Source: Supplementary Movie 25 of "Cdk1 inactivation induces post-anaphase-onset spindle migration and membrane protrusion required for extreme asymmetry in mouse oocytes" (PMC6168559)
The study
The authors film live mouse oocytes, removed from the ovary and freed of surrounding cells, through the end of the first meiotic division, which is normally very unequal and yields a large oocyte and a small polar body. They test how the spindle, F-actin and cell-cycle regulators contribute to it.

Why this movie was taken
To follow the spindle and the cortex together in one oocyte during division. Red is the F-actin probe UtrCH-mCherry, which outlines the cortex; green is the microtubule dye SiR-Tubulin, which labels the spindle. Chromosomes are not labelled. No drug treatment is mentioned for this movie, so the oocyte is probably an untreated control. Single panel: a maximum projection of the spindle channel over a single plane of F-actin. Confocal stacks were taken every 5 min. The printed clock is hh:mm, apparently relative to anaphase-onset, and runs from -00:30 to 01:15. No scale bar value is known for this file.

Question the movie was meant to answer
Where on the cortex does the division furrow form relative to the spindle, and when?

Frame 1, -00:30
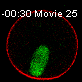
The oocyte is poised in late metaphase I, about half an hour before anaphase, with its spindle already off-centre. Mouse oocytes lack centrioles, so many microtubule-organizing centres and chromosome-driven microtubule assembly build a barrel with broad poles, as SiR-Tubulin shows here. From other work, the spindle assembles near the cell centre and a cytoplasmic actin network carries it to the cortex. There, chromatin-derived Ran-GTP signals promote a thickened actin cap. At anaphase, APC/C activity lowers Cdk1 activity and lets RhoA assemble an actomyosin ring, which pinches off one chromosome set in a small polar body.

In this oocyte migration looks nearly complete: one pole lies just beneath the cortex, while the other still reaches close to the cell centre, because the spindle spans nearly half the oocyte's diameter. It lies roughly along a radius, slightly tilted. The UtrCH-labelled cortex is a smooth circle with no furrow, and its F-actin looks somewhat thicker beside the outer pole, perhaps an early cap.

This poses the geometric problem. A furrow at the midplane of so long a spindle, in its present position, would cut off a large piece of cytoplasm. The movie can show whether the furrow instead starts nearer the outer pole, and whether the spindle moves outward as it forms.

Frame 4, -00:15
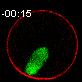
The oocyte is still in metaphase, and its spindle is being repositioned as an intact unit. The SiR-Tubulin barrel keeps about the same length and its middle is neither narrowed nor newly faded, so there is no sign of anaphase yet. Over 15 minutes it swings by roughly 15 degrees, its outer pole travelling along the cortex while its inner pole stays near the cell centre. The UtrCH-thickened cortex shifts about 10 degrees the same way, so spindle and early cap move together. Slow rotation of the whole oocyte could carry both, or the cap could be rebuilt as the chromosomes move; the rest of the cortex is too smooth to tell.

The spindle also seems to advance slightly: the outer pole now almost touches the cortex and the inner pole has edged outward, probably driven by actin-based forces, since these spindles have few astral microtubules. SiR-Tubulin brightens, mainly at the outer pole, which may mean denser microtubules or continued dye uptake.

No furrow has formed. The long spindle still reaches deep into the oocyte.

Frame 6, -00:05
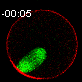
The oocyte is still in metaphase minutes before anaphase, and its spindle and actin cap are still moving around the periphery together while the cap concentrates. The SiR-Tubulin barrel keeps its length and broad poles while swinging another 20 degrees or so, somewhat faster than before. The middle of the UtrCH-rich cap shifts by about 15 degrees in the same direction, matching the outer half of the spindle. The cap is not simply carried along, however: its trailing edge returns to a thin rim while its leading edge advances much less, so it narrows from about 90 to 60 degrees of the circumference and its F-actin becomes denser.

Rotation of the whole oocyte would move both edges alike, so some of the cap must be remodelled, probably as actin assembly follows the chromosomes' Ran-GTP signal. Rotation may still contribute to the swing.

The outer pole now meets the cortex, flattened or slightly broadened there, while the inner pole has moved only slightly outward. The inner pole has brightened, probably through microtubule accumulation or further dye uptake. With no furrow or central narrowing, division has not visibly begun, and most of the spindle still lies deep in the cytoplasm.

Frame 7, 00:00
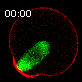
The oocyte has entered anaphase, and its cortex is already deforming around the outer spindle pole. The spindle lengthens by roughly a fifth in five minutes and SiR-Tubulin fades by about a third at its middle without the spindle narrowing, consistent with microtubules sliding apart and leaving a sparser midzone. The outer pole meets the cortex and advances only a little with it; most of the added length extends inward, so the inner pole returns closer to the oocyte centre.

UtrCH-labelled F-actin becomes thicker over the outer pole, where the cortex bulges. A clear indentation on one side and a kink on the other flank this bulge, about a fifth of the way along the spindle and well short of its midplane. They mark the base of an emerging protrusion and may or may not yet be a constricting furrow. In other mouse oocytes the anaphase spindle migrates into the membrane and raises such a protrusion (PMC7341875). Spindle pushing could act here, but the bulge is wider than the spindle and extends mostly to one side, so cap actin or contraction at its edges probably contributes. Five-minute sampling cannot order bulging and spindle elongation. The earlier swing has essentially stopped.

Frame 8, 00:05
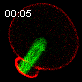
The oocyte's cap cortex has become a distinct bud enclosing the outer quarter to third of the spindle, and the spindle has begun to move outward with it. Measured from the cortex opposite the bud, both poles advance by about 5% of the oocyte's diameter in five minutes, so the spindle is translating and no longer extending inward. In other mouse oocytes spindle speed jumps just after anaphase onset and the spindle pushes out the polar body (PMC7341875), which fits this movement. Contractile pressure could also fill the bud and carry the spindle with it; this view cannot tell which leads. The flanking indentations deepen into a furrow, probably through an actomyosin ring.

The spindle gains little length but narrows. SiR-Tubulin is now more even along it, with the outer pole dimmer and the midzone refilled, perhaps as microtubules assemble into a central spindle. The spindle also swings back by 10–15 degrees, opposite to its metaphase turn, possibly as the cortex reshapes.

UtrCH-labelled F-actin outlines most of the bud and extends inward on one side, appearing to cross the spindle; because the spindle is projected, this does not show that it has been cut. The bud base still lies well short of the spindle midpoint, so more outward movement or reshaping is needed for the two to meet.

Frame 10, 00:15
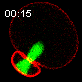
The oocyte is closing its furrow while the spindle moves out through it, so the mismatch is being corrected during ingression. The bud base lay about a quarter of the way along the spindle from the outer pole. The furrow now crosses a little over two-fifths of the way along, so it nears the midpoint without quite reaching it, and the bud holds about half as much spindle length again.

The outer pole stays pressed flat against the bud cortex, which moves slightly outward. The inner pole moves outward further, partly because the spindle shortens by about 7% and partly because the spindle as a whole continues to advance, while the furrow plane shifts inward and the bud widens and deepens. Continued spindle migration into the bud, known from other mouse oocytes (PMC7341875), fits this advance; actomyosin constriction and cytoplasmic pressure probably help enlarge the bud, and microtubule loss at the inner pole may contribute to shortening.

The UtrCH-labelled furrow arms converge, and the spindle gains its first waist exactly there, consistent with the ring squeezing the central spindle. SiR-Tubulin brightens in both halves, suggesting compaction or further dye uptake. Microtubules still run through the neck, so although F-actin signal spans it, the polar body is not yet separated.

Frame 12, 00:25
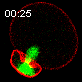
The oocyte is now compacting the spindle around the division neck, and the earlier mismatch continues to shrink. The spindle shortens by a further 15% or so, almost entirely in its inner half, bringing the neck to roughly 45% of the way along from the outer pole. The inner half also dims steadily, consistent with microtubule loss as its pole moves outward, although out-of-plane tilt could add to the apparent shortening. Over the same interval the spindle swings another 15–20 degrees, the outer half fanning out against the bud cortex.

The neck narrows only modestly, but UtrCH and SiR-Tubulin now overlap over a longer stretch of it. The ring is probably bundling the central spindle toward a midbody. F-actin thickens into broad, uneven pads on both sides, which bulge into the bud and flatten its once-rounded lobes. These may be folded furrow membrane or accumulating ring actin. Microtubules still bridge the neck, so separation is not shown.

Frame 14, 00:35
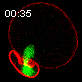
The oocyte is now constricting the neck while spindle length and furrow position hardly change, so the outward correction has largely stalled. The neck narrows by roughly a third, but still lies slightly on the polar-body side of the spindle midpoint.

The central spindle becomes a slender bridge overlapped by UtrCH signal, consistent with ring-driven bundling toward a midbody. The outer half loses the broad fan seen earlier, mostly in the first five minutes, and gathers toward one side of the bud. Microtubule disassembly or bundling at the splayed edges could explain this. The two halves now meet at a slight bend, so the neck probably acts as a pivot.

The bud flattens against the oocyte, perhaps by returning cytoplasm through the neck or spreading out of plane. One furrow arm straightens into a dense F-actin band while the other remains a lumpy pad, so the furrow is still asymmetric. Microtubules still cross the neck, and abscission is not shown.

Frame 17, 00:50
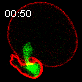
The oocyte's future polar body is changing shape while the division neck remains bridged by microtubules. The bud cortex stays smooth for the first five minutes, then pinches near the end farthest from the spindle. Five minutes later that pinch has partly relaxed, leaving a crumpled outline. The oocyte's own cortex remains thin and smooth, so the change is local. Contraction by actomyosin retained from the cap is a likely cause, but myosin is unlabelled, and passive buckling or a bud turning through the single F-actin plane could look similar.

At the neck, UtrCH and SiR-Tubulin overlap condenses from a long, diffuse stretch into a short transverse band, consistent with a tightening ring around a forming midbody. The lumpy F-actin pad resolves into a curled arm around a small pocket, favouring folded furrow membrane.

The outer half of the spindle shifts into one side of the bud. The inner half dims, narrows and tapers toward the neck, probably losing microtubules, but does not shorten. The actin band lies about two-fifths of the way along from the polar-body pole, while the microtubules are thinnest near the spindle midpoint, so ring and midzone are close without coinciding exactly. Abscission is not shown.

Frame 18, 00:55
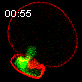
The polar body's spindle remnant has swung to the opposite end of the bud in five minutes, while the main oocyte cortex hardly moves, so this is not whole-oocyte rotation. The outer half of the spindle now fills the end that was pinched and empty, leaving sparse microtubules trailing along the bud cortex toward the end it vacated.

The pinched end has become smooth and rounded again, which argues against simple buckling of a shrinking bud. In other dividing cells, alternating contraction at opposite ends can drive cytoplasm back and forth; something similar could happen here. The bud could equally have rolled or tilted around its neck, and only microtubules, not cytoplasm, are labelled inside it.

The inner half shortens by about a third and dims further, consistent with continuing disassembly, though its new tilt may contribute. The curled F-actin arm becomes a broad mesh and the opposite arm fades, perhaps because the single F-actin plane now cuts the furrow differently. The compact overlap band also spreads into an arc, weakening the case for steady midbody tightening. Microtubules still appear to bridge the neck.

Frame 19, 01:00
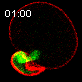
The polar body's two ends have become very unequal: the end its spindle remnant left tapers from a blunt lobe to a thin wedge under dense F-actin, while the other end swells, rounds up and presses against the oocyte. Contraction at the vacated end, squeezing cytoplasm across, would explain the pairing. The actin-poor interior of the bud, however, loses about 30% of its area in this plane, so the bud must also be tilting, flattening out of plane or changing volume; flow between its ends is not established.

The outer spindle half moves up against the neck-side cortex, and the inner half swings the same way by some 30–40 degrees. This matched pivot suggests that the midzone bridge still couples them mechanically, so a swelling or turning bud may be moving the remnant like a lever. The inner half becomes rounder and shorter in projection but does not dim further, so tilt may explain its shorter outline better than microtubule loss.

UtrCH and SiR-Tubulin overlap at a compact waist, again consistent with a forming midbody. The bridge persists, and abscission is not shown.

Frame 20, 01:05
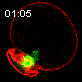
The polar body has turned or reshaped again: the swollen end has emptied within five minutes, and the outer spindle half lies toward the middle of the bud as a compact, rounded mass. Both ends now taper to thin wedges and both shift the same way along the oocyte, so tilting or rolling of the bud is the more likely cause; a switch in contraction to the swollen end could add to it. The actin-poor interior shrinks by more than half in this plane as a broad UtrCH mesh takes its place. That mesh is probably neck-side cortex cut obliquely, so the thin remaining crescent need not mean lost volume.

UtrCH overlaps much of the rounded SiR-Tubulin mass and surrounds a small actin-poor centre, perhaps the neck and ring seen partly end-on.

The inner half dims and becomes patchy, but with the bud turning, a new tilt or loss from the imaged depth could do this as well as disassembly. It hardly shifts while the outer half moves, so the two halves do not always move together. The waist is no longer resolved, so the bridge may be hidden, and abscission is not shown.

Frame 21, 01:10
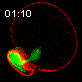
The dividing oocyte still has a microtubule bridge, now a slender stalk running from the inner spindle half through the neck into the polar body. UtrCH overlaps SiR-Tubulin at its polar-body end, with F-actin-rich furrow walls on either side, as expected for a ring tightened around a forming midbody. Abscission is not shown.

The outer half spreads back into the end of the bud that held no spindle five minutes ago and lies along the cortex, almost crosswise to the bridge. The opposite end retracts slightly and holds few microtubules. The actin-poor interior of the bud more than doubles in this plane and the neck comes back into side view, so the bud probably tilted back; this fits the earlier end-on reading of the ring. Alternating contraction could contribute.

The inner half reappears brighter, longer and well defined, so its fading five minutes ago was probably tilt or loss from the imaged depth. Microtubule regrowth toward a meiosis II spindle is another possibility, but one frame cannot establish it.

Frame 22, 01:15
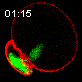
The oocyte and polar body look almost fully partitioned in this plane. UtrCH-labelled cortex lines the polar body's neck side, and near the neck it runs as two closely spaced layers, probably the facing cortices of the two cells. The microtubule stalk has shrunk to a short SiR-Tubulin patch overlapping UtrCH between them, and only weak, broken signal remains between that patch and the inner spindle half. This fits a compact midbody, but a thin or dim bridge could persist, so abscission is still not shown.

The outer spindle half shifts again, filling the end that was nearly empty and leaving a wedge under thick F-actin at the other. That wedge extends well along the oocyte, and the actin-poor interior enlarges again by about 60% in this plane, so turning of the bud probably contributes more than contraction at one end.

The inner half stays equally bright and perhaps longer, so regrowth remains unproven. Overall, the bud base formed near the outer pole around anaphase onset; the furrow then approached the spindle midpoint as the spindle moved outward and shortened and the bud grew.

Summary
The oocyte divides unequally by bringing one pole of its long, acentrosomal spindle to an actin-rich cortex, budding that cortex outward, moving the spindle into the bud and closing a ring around the central spindle. From -00:30 to -00:05 the metaphase spindle kept its length and swung around the periphery with its F-actin cap, which narrowed and thickened. At 00:00 the spindle had lengthened by about a fifth, its midzone had faded, and the cortex bulged over its outer pole. By 00:05 a bud enclosed the outer quarter to third. From 00:00 to 00:25 the spindle midpoint advanced by about 13% of the oocyte's diameter, while after 00:05 the spindle also shortened, bringing the neck close to its midpoint. Spindle migration into the membrane after anaphase onset is known from other mouse oocytes (PMC7341875). By 00:35 the neck had narrowed around a slender microtubule bridge, probably through actomyosin constriction. From 00:45 the polar body changed shape repeatedly, and from 00:55 its spindle remnant shifted from end to end, probably in part because the bud tilted. By 01:15 F-actin nearly separated the two cells in this plane, but abscission was not shown.

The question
Two steps need separating. The base of the bud appears first, at 00:00 and not at -00:05, at the edges of the F-actin cap: about a fifth of the way along the spindle from its outer pole, and a quarter at 00:05. The furrow that visibly squeezes the spindle comes later: its first waist is at 00:15, a little over two-fifths of the way along, and by 00:25 the neck lies at 42–50%. So the cortex first folds near the outer pole, and the furrow constricts near the midzone after the spindle has advanced and shortened and the bud base has moved inward. That end point resembles other mouse oocytes, where furrowing at the base of the protrusion coincides with the midzone (PMC7341875). The answer holds for this oocyte, with a projected spindle over a single actin plane, and times are good to five minutes. The order of anaphase and bulging is not resolved here; in the same study's Supplementary Movie 6 the midzone fades one frame before the cortex bulges. What positions the furrow remains untested.

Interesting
1. The spindle translates outward as the bud forms. Both poles move away from the opposite cortex between 00:00 and 00:05. It may push the bud out or be drawn in by cap and ring forces. Confidence is moderate to high for the movement and low for the cause. Blocking actin or myosin at anaphase onset while tracking both poles in 3D would test it.

2. The spindle shortens mainly in its inner half between 00:05 and 00:25, and that half ends dimmer than the polar-body half. The inner half is also dimmer late in Supplementary Movie 6. Unequal microtubule loss could help align midzone and furrow, but transfer of spindle into the bud, tilt or dye distribution could mimic it. Confidence is moderate for the shortening and low for the cause. Photoactivated tubulin marks tracked in 3D would separate disassembly from sliding.

3. The polar body reshapes from 00:45 while the oocyte cortex stays smooth. Its actin-poor interior in the single plane shrinks to about a third from 00:55 to 01:05 and regains its size by 01:15, which fits tilting better than flow between its ends; contraction may add to it. Confidence is high for the shape change and low for contraction. Full F-actin volumes with labelled myosin, plus myosin inhibition after furrowing, would test it.

